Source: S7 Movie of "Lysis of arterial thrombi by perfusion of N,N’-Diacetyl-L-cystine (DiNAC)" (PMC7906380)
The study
The authors form platelet-rich "white" thrombi in vitro by pumping lightly heparinised whole pig blood through a collagen-coated glass tube with a stenosis at arterial shear, then perfuse candidate clot-dissolving agents or saline and film the thrombus.

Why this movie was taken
It belongs to the close look at the thrombus during perfusion with DiNAC (N,N'-diacetyl-L-cystine, the disulfide dimer of N-acetylcysteine) in PBS; the concentration is not stated for this movie. Plain colour view through a dissecting microscope, with no fluorescent markers; red or pink is blood. Single panel, tube seen from the side; inner diameter 1.5 mm away from the stenosis, narrowed 60-80% in diameter. The first frame shows a blood-filled tube, so blood perfusion may be included; the tube looks different in the last frame, so clips may have been joined. Images were captured at 5 frames per second and agents perfused at 1 ml/min for an hour; no clock or scale bar is visible in the two frames checked, and playback speed is unknown.

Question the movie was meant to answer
Does the shape, size or position of the thrombus change while DiNAC is perfused, and if so where and how?

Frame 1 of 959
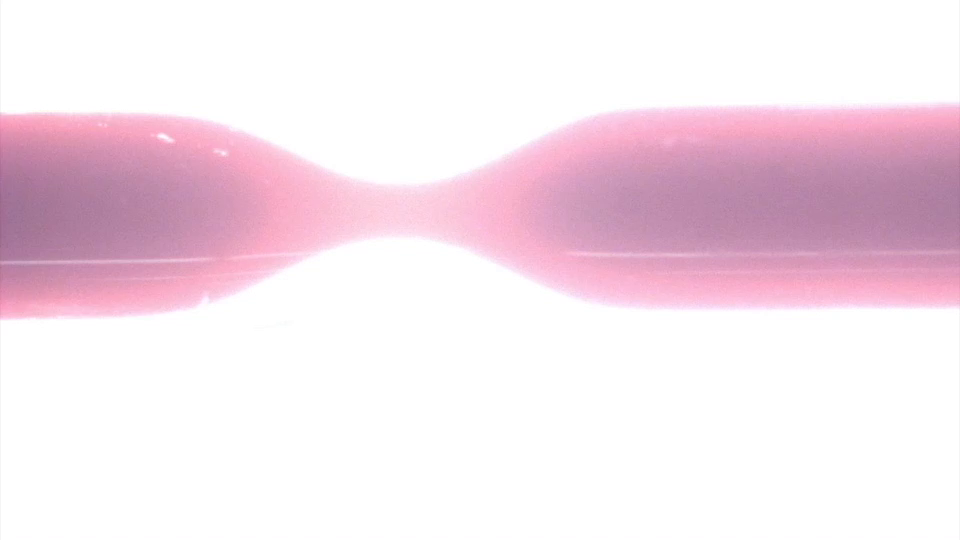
Whole pig blood fills a collagen-coated tube that stands in for a narrowed artery, and its platelets have not yet built a visible clot. From other work, plasma von Willebrand factor (VWF) sticks to collagen and unfolds under the high shear of a stenosis. Its exposed A1 domains then catch fast-moving platelets through GPIb, and activated platelets lock together through integrin αIIbβ3 and release more VWF. The result is a "white" thrombus, rich in platelets and VWF and poor in red cells and fibrin; light heparin limits thrombin and so favours this type.

Here haemoglobin in the red cells supplies the contrast. Blood reaches both walls, and the throat, about a quarter of the full width, keeps a smooth outline with no pale mass intruding. It looks paler there largely because light crosses less blood, so a thin platelet layer could go unseen. A still frame cannot show flow or its direction.

The experiment asks whether DiNAC changes a formed thrombus. N-acetylcysteine can cut VWF's disulfide bonds with its free thiol; DiNAC's sulfurs are already paired, so it could act only indirectly, perhaps by thiol–disulfide exchange. Any loss must also be separated from mechanical detachment by flow.

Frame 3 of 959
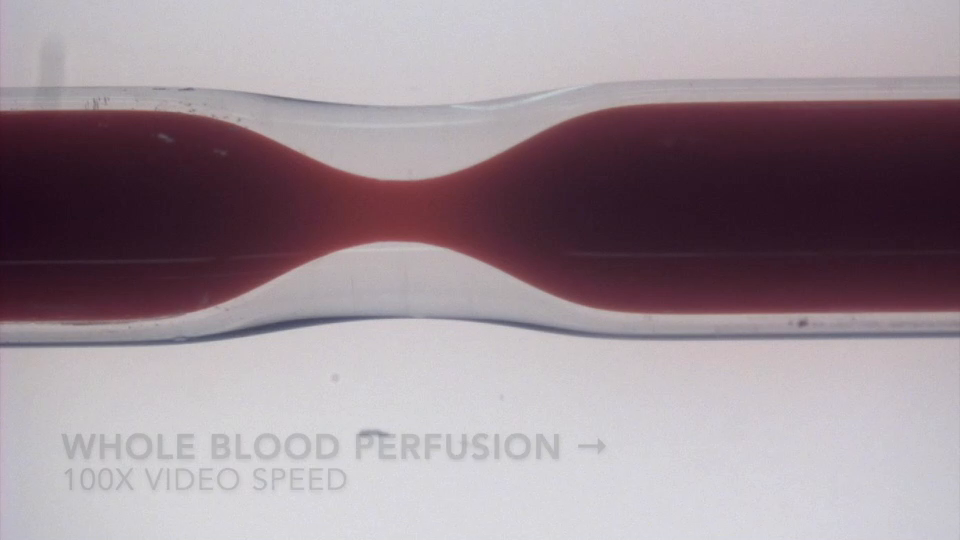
Platelets have not built a visible thrombus yet: blood fills the throat from wall to wall and its outline stays smooth. The darker blood is a change in camera exposure, not in red-cell content. At the labelled 100x speed, two frames probably span only seconds, perhaps too short for a visible deposit, though a thin platelet layer could be present unseen.

The label identifies this as the blood-perfusion stage, with the arrow giving left-to-right flow, so DiNAC is not yet acting. With glare gone, the throat measures about 30% of the full width, correcting my earlier quarter: roughly a 70% stenosis. If flow is steady, wall shear rate scales with the inverse cube of diameter, so it is some 35–40 times higher in the throat than in the wide tube. Known physiology predicts that red cells crowd platelets toward the wall while this shear stretches VWF on collagen, so growth should start at or near the throat.

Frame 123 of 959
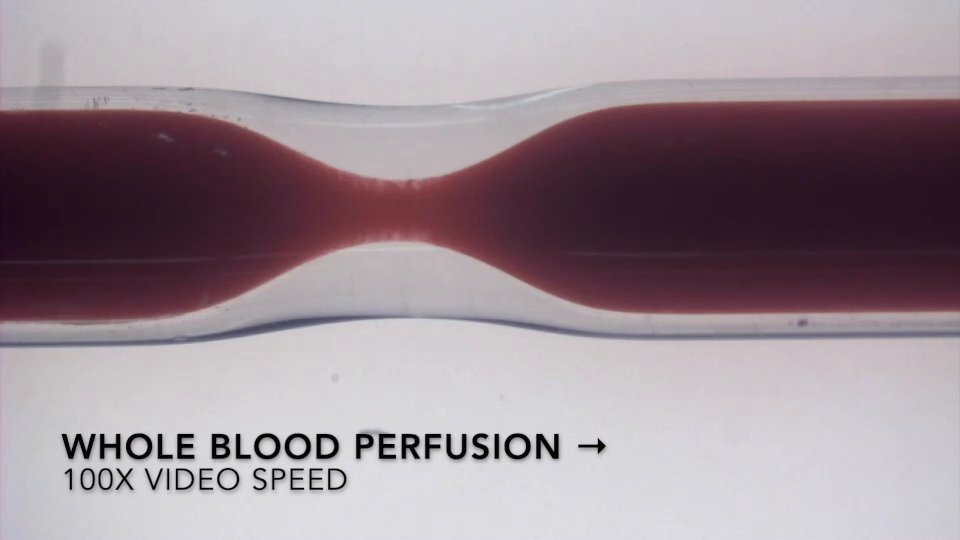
Platelets have begun to build a thrombus at the throat. Pale, ragged tufts now project from opposite walls, spanning the last part of the converging slope and the narrowest segment; the diverging wall and wide tube stay smooth. The tufts are pale because packed platelets and VWF probably exclude red cells. This placement supports the earlier prediction that growth starts where shear is highest, since collagen should be available elsewhere too.

Growth came after a lag: the outline was smooth at first, faintly roughened about two-thirds of the way through, then clearly toothed. If playback is about 30 frames per second, the interval is roughly 6–7 minutes. In similar models, such a lag reflects VWF and a first platelet layer covering collagen, after which platelets capture platelets much faster. Separate tufts suggest that early aggregates seed their own growth, probably because their tips meet faster flow and more platelets. Blood still fills most of the throat, so it is not occluded.

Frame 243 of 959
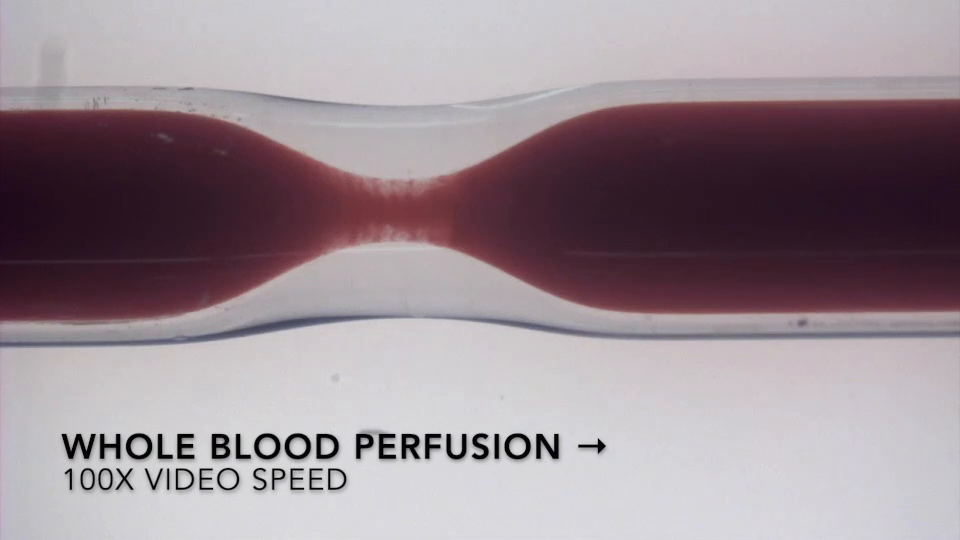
The platelets are now turning scattered tufts into a thicker, nearly continuous thrombus lining the throat. The pale masses deepen from both walls and partly merge, while the deposit extends downstream to the start of the diverging slope. Faint ribs cross the blood column between the tufts, so platelets have probably also settled on the near and far walls, forming a ragged collar.

Growth is steady, with no visible loss of a large piece, so capture is outpacing detachment over what is probably another 6–7 minutes. The collar ends in an increasingly sharp step, beyond which blood looks darker and the wall smooth. Wall shear falls quickly as the tube widens, probably leaving VWF less stretched and less able to catch platelets there.

A darker central channel, about half the throat's width, still joins both sides. If the pump holds flow constant, this narrowing raises shear further, favouring VWF-mediated capture but also pulling harder on the tufts.

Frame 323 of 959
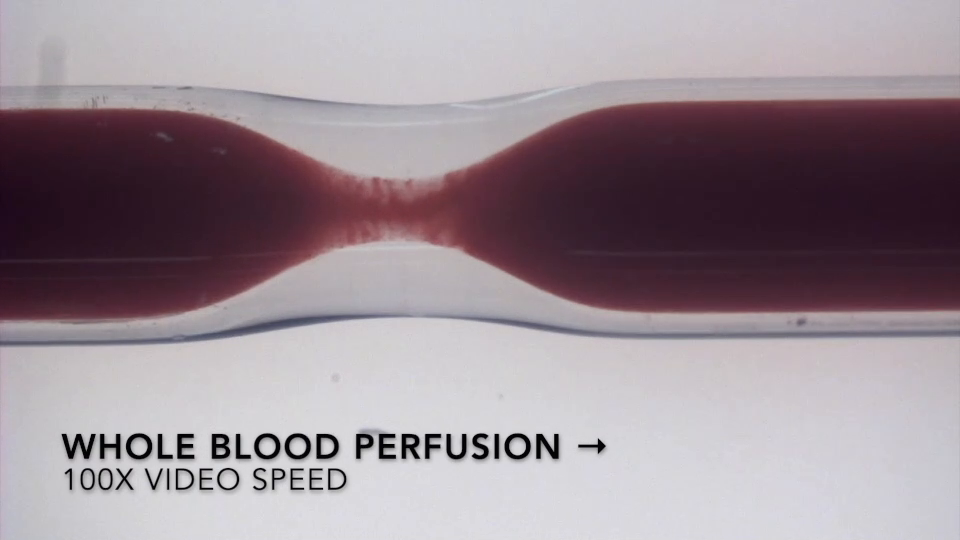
The platelets keep enlarging the thrombus inward and are now extending it past the throat's exit. Pale masses from opposite walls deepen, especially in the downstream half of the throat, and squeeze the darker blood path into an irregular channel, perhaps a third of the throat's width. In this side view, deposit on the near and far walls could hide the true opening, so I cannot call it open or occluded.

The sharp downstream step holds its place for the first third of the interval, then turns into an oblique edge. It re-forms later, roughly a tenth of the wide tube's diameter farther along the diverging wall, and becomes ragged and oblique again at the end. My earlier idea that falling shear would stop growth at the first step was therefore too strict. The thrombus itself probably narrows the exit, carrying high shear downstream, where VWF can stretch and catch more platelets. Because the step comes and goes, it may partly mark how blood streams leave the throat; local breakage or reshaping could also change it, but no large piece is seen leaving. This spans roughly 4–5 minutes if playback is 30 frames per second, still before DiNAC.

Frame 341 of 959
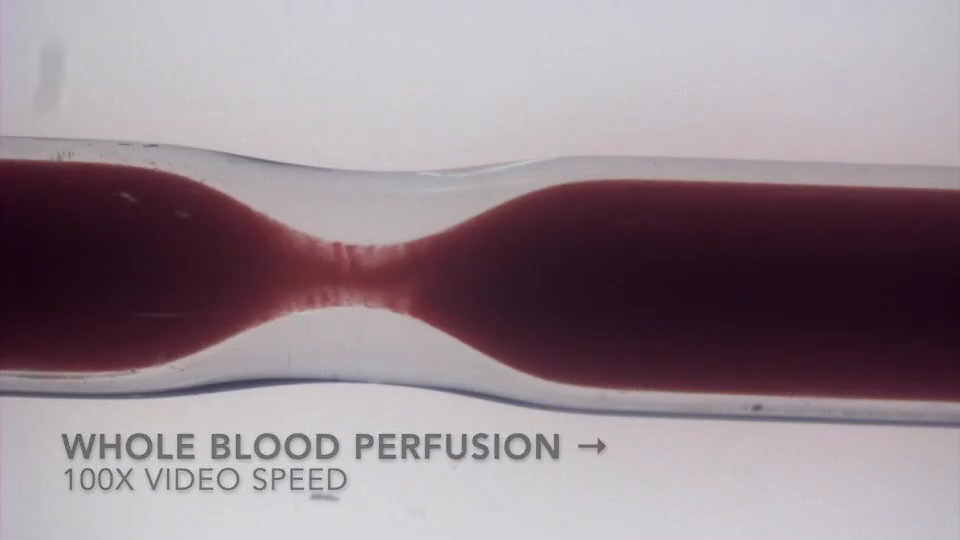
The platelets keep a substantial thrombus in the throat but add little visible bulk over this interval, about one minute if playback is 30 frames per second. Pale tufts still line both walls and hold their shape as the tube is displaced, so VWF and αIIbβ3 links probably make the aggregate cohesive and anchor it to collagen.

Near the end, the tube shifts and tilts again. The oblique downstream edge is abruptly replaced by a steeper boundary at the throat's exit, and the darker channel becomes harder to trace. Loosely held platelets or trapped red cells could have moved, but a changed viewing angle or a joined clip could explain this equally well. My inference that growth had spread along the diverging wall is therefore less secure.

Blood still fills both sides. The fading label suggests the blood stage is ending, so this is probably close to the baseline for DiNAC. Neither flow nor occlusion can be judged here.

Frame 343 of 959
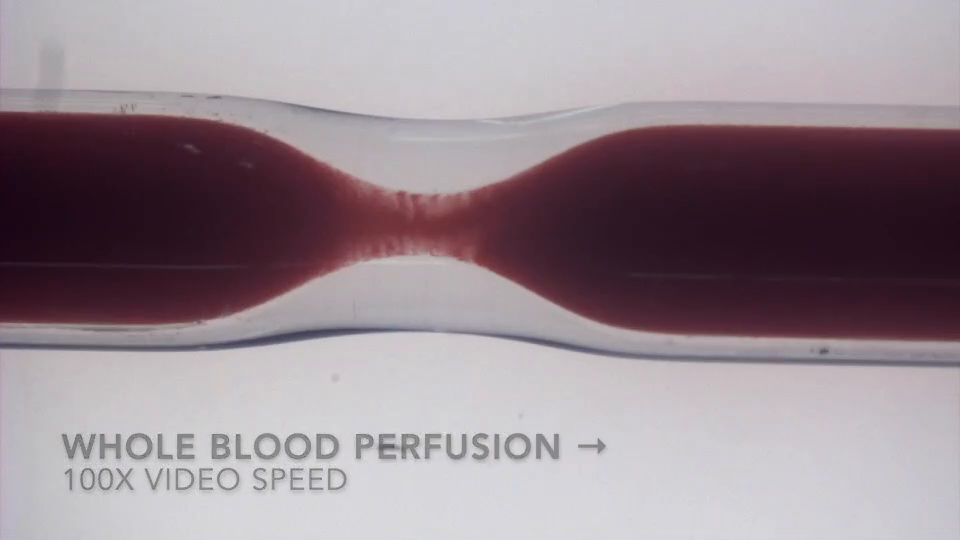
The thrombus shows no clear growth, loss or migration over these two frames, probably about seven seconds at 100x if playback is 30 frames per second. The whole tube shifts, and the marks on its glass travel with the throat, while the pale tufts on both walls keep their places relative to the narrowing. Platelets therefore remain attached as a mass, probably through VWF and GPIb on collagen and αIIbβ3 links between platelets, though so brief a view says little about how strong those links are.

The steep boundary at the throat's exit also persists after the shift, so it is not a one-frame blur, but it could still reflect viewing angle or a real rearrangement. Blood still fills both sides and the label still reads whole blood, so nothing here can be credited to DiNAC. Any later change in thrombus position should be judged against the throat wall.

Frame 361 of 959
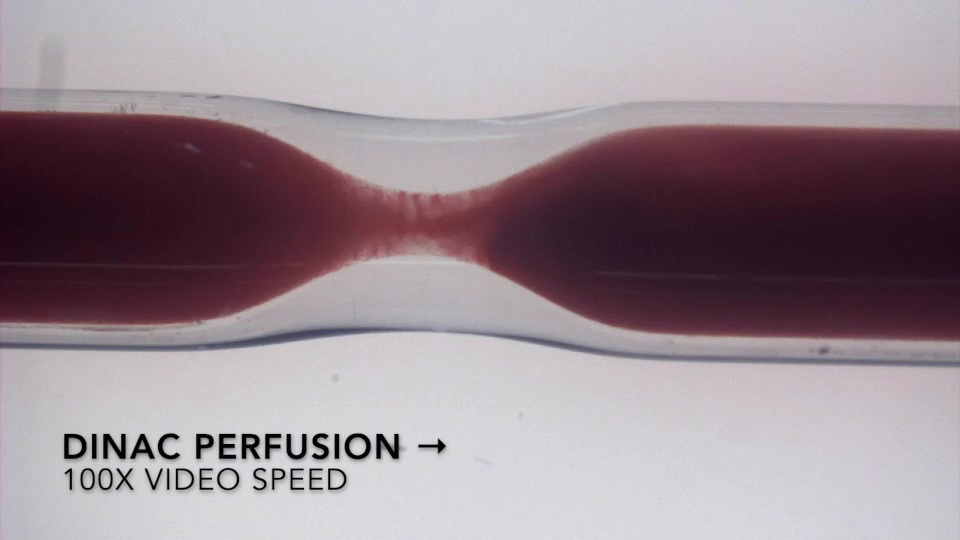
The thrombus enters the DiNAC stage essentially unchanged. Its pale tufts still line both throat walls, and the steep boundary at the exit remains, though the darker path just inside it looks a little more curved. Platelets therefore remain anchored, with no large piece lost; small rearrangements inside the throat cannot be excluded.

The label now reads DiNAC, yet red cells still fill the tube on both sides. At 1 ml/min, clear fluid moving freely would replace the roughly 10 microlitres of blood in view within about a second, whereas this interval is probably about a minute if playback is 30 frames per second. Either DiNAC is still behind blood in the inlet tubing, or the thrombus is blocking or strongly slowing flow. The slightly lighter blood could mean early dilution, but its darkness has also flickered with exposure. This is therefore the baseline: DiNAC has probably not yet reached most of the VWF.

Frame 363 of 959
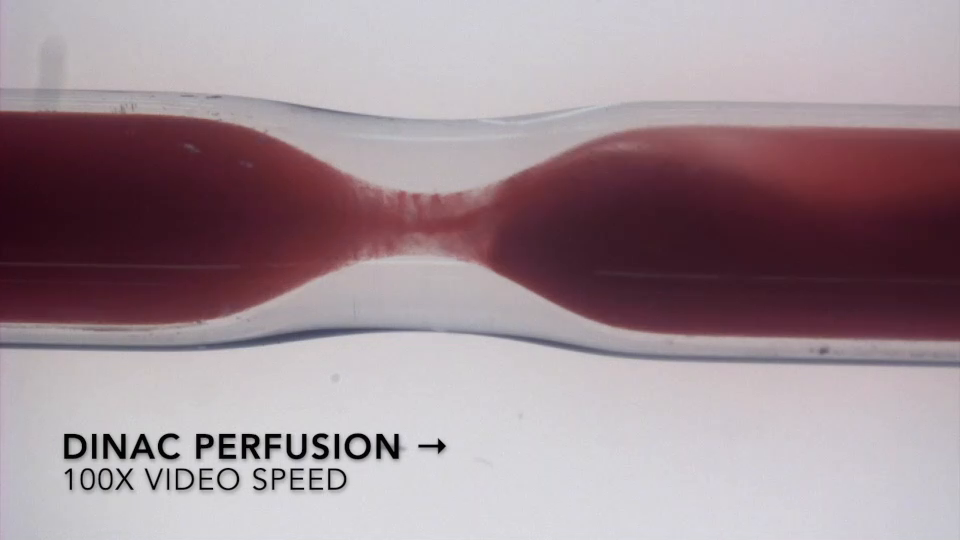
Paler, red-cell-poor fluid has appeared downstream of the thrombus, so fluid there is moving or mixing, while the thrombus itself stays anchored. The pale zone runs along one wall from near the exit of the throat and widens downstream. Blood along the opposite wall stays dark. Upstream blood also becomes slightly lighter, while the background outside the tube hardly changes, so the change is in the blood and not in exposure.

Fluid may be leaking through the thrombus: its darker path now stands out more clearly and bends toward the same wall, as an off-centre outlet jet would. That fluid could be diluted blood carrying DiNAC, and the faint upstream lightening fits its first arrival. Plasma that passed the packed platelets while red cells were held back, or red cells separating in slow flow, remain possible. PBS entering from downstream is less likely, because the upstream side lightens too.

Over probably seven seconds, free flow at 1 ml/min could have replaced the whole volume in view several times, so strong obstruction, a delayed supply or fluid slipping past a heavier red-cell layer all fit. The wall tufts show no clear loss or migration, and DiNAC's arrival is unproven.

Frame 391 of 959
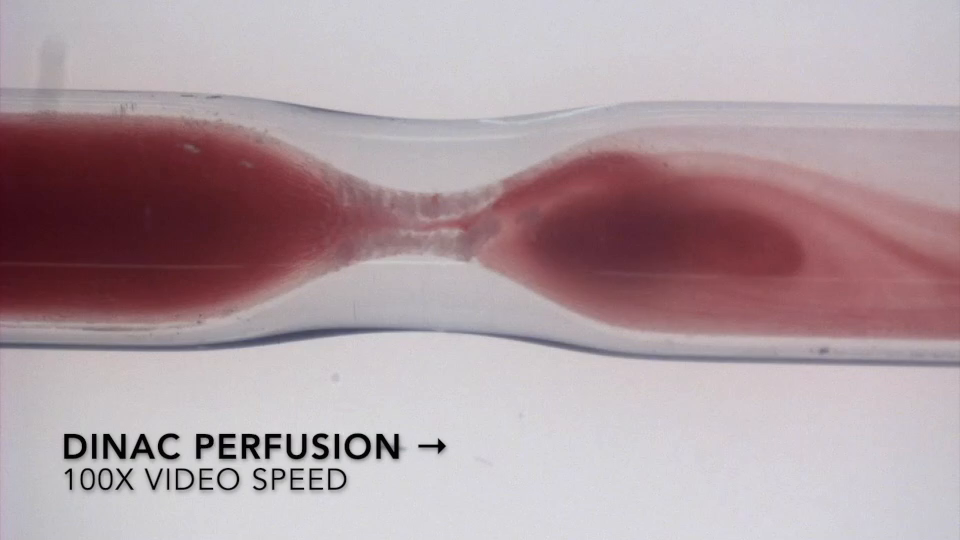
Fluid is now probably threading through the thrombus, washing red cells out of it and from the tube beyond, while the platelet mass stays anchored. A narrow, winding red-cell-rich path crosses the throat and joins a band that hugs one diverging wall. Beside it, a dark pool of blood shrinks, with pale streaks curling around and into it. This pattern fits an off-centre jet beside a recirculating pocket; density differences could also help layer the fluids.

As the blood thins, two grey clumps come into view at the downstream end: one capping a wall deposit at the exit, the other standing apart just beyond it at the edge of the pocket. The second holds its place, so it is probably tethered. Both could have been hidden in dark blood since the blood stage, or have been drawn out now; the frames cannot tell which. The ribbed tufts in the throat show no clear loss.

Blood still fills the upstream core, but its margin near the throat has paled, perhaps because dilute fluid is reaching the thrombus along the walls. Clearance takes about 90 seconds if playback is 30 frames per second. Slow clearance may mean restricted flow, but sheltered or settled red cells would also linger. The steep exit boundary I tracked was probably largely the edge of trapped blood. DiNAC may be arriving, but clearing blood is not thrombolysis.

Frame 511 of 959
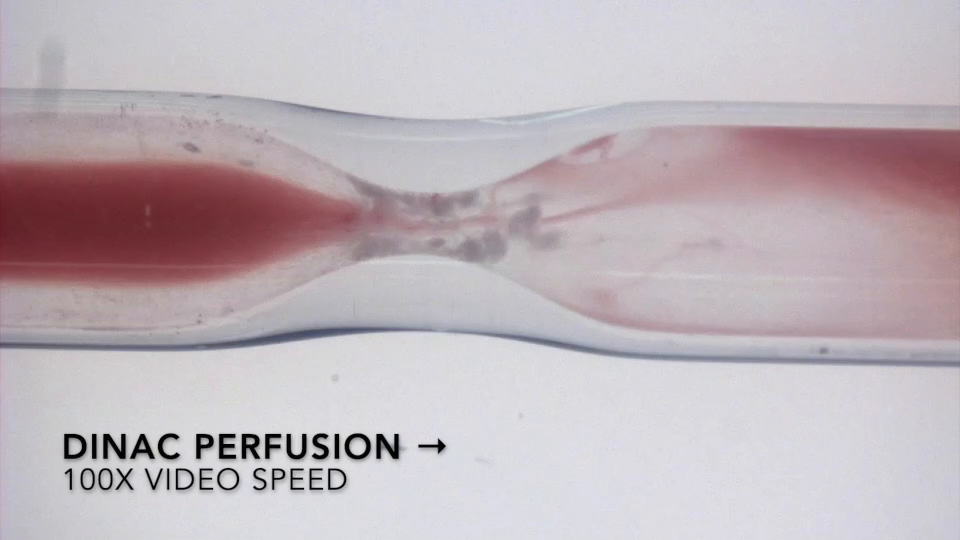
The thrombus is now breaking up at its downstream end, its first clear loss of material during the DiNAC stage. For roughly the first half of the interval, the jet mainly stirs and dilutes trapped red cells into curls, while the cap at the exit and the clump just beyond it hold their places. Then the ribbed platelet lining separates into clumps with clear gaps. The pocket is briefly flushed with clear fluid, and straight afterwards a long grey piece stretches from the exit with a darker clump near its tip. Within probably a minute both are gone from there, and grey debris tumbles through the pocket, so pieces were carried off. New clumps then gather at the exit, while much of the thrombus stays in the throat.

The outflow straightens once more as clumps sit across the exit, so thrombus pieces and jet probably influence each other; the frames do not show which leads. Upstream, pale fluid now surrounds a shrinking blood core, plausibly bringing DiNAC along the walls. If the tube lies flat and is seen from above, this core may be red cells settled on its floor, so it says little about blockage.

Thiol–disulfide exchange could weaken VWF links, but the flush alone could tear the clumps loose. In the study's saline movie the throat deposit keeps its outline and does not break into clumps, which favours a DiNAC effect, though that is another thrombus. This probably spans 6–7 minutes.

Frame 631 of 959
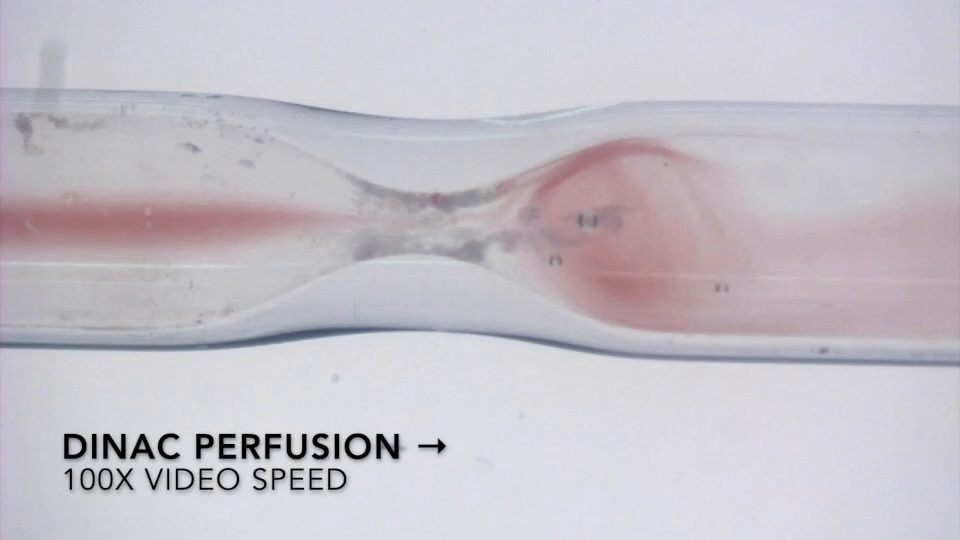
The thrombus keeps losing or shifting material at its downstream end, while platelets lining both throat walls stay anchored. Early on, upstream blood is swept out within one or two views and the discrete clumps beyond the exit are pushed against one diverging wall, where they regroup and trail; a separate grey clump passes farther downstream soon after. Later the trail lifts off that wall and largely clears from it, leaving a few grey pieces in the expansion. A paler central path now separates the wall deposits, which fits partial reopening, though red-cell washout exaggerates it.

The upstream blood band returns narrower after the sweep, sharpens and then thins. Flow probably surged and stirred the red cells, which then settled again, supporting the view of a dense layer on the floor of a horizontal tube.

A grey clump also appears on the upstream wall at that surge, and bubbles reach the expansion soon after. DiNAC could be weakening VWF links, but a surge or passing bubble could tear clumps away too. The changing outflow curls probably reflect unsteady flow around the moving pieces. This again spans roughly 6–7 minutes.

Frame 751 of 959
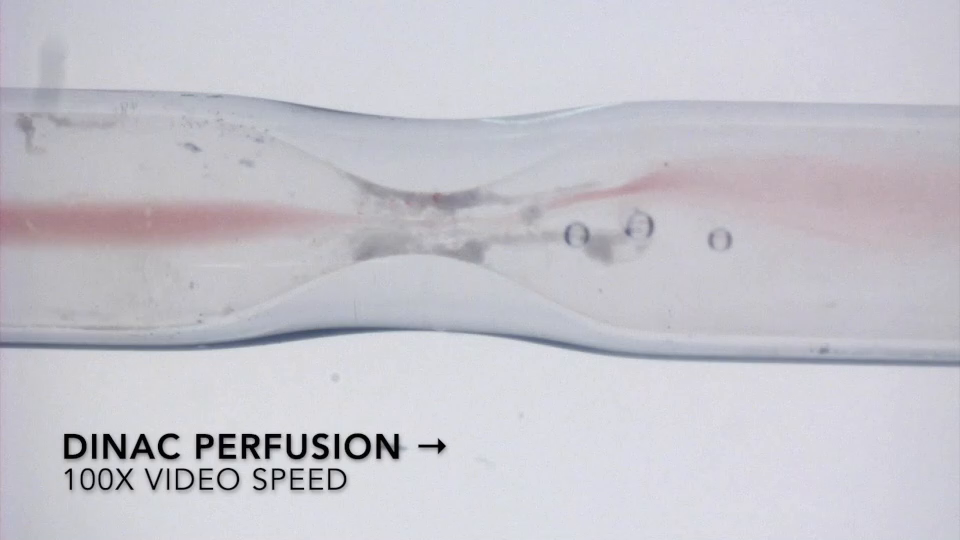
The thrombus now changes slowly: platelets stay anchored along both throat walls, while its downstream end is drawn into thin streamers. A grey strand runs from one wall deposit to a clump in the expansion, and a finer one trails from the opposite wall. The clump shifts and compacts but stays near the exit as blood around it clears, returns and clears again. It is therefore probably tethered, not free as some pieces seemed earlier. VWF could form such flexible links, with DiNAC loosening the aggregate, but flow alone can also stretch it.

The outflow alternates between a curl and a straighter stream along one wall, so flow through the throat continues but is unsteady, probably as the streamers shift. A bubble moves onto the tube's midline, as expected if it rises to the top of a horizontal tube seen from above; this supports reading the upstream red cells as a floor layer. The bubbles enlarge and linger rather than pass, so they too may disturb the flow. This spans roughly 6–7 minutes.

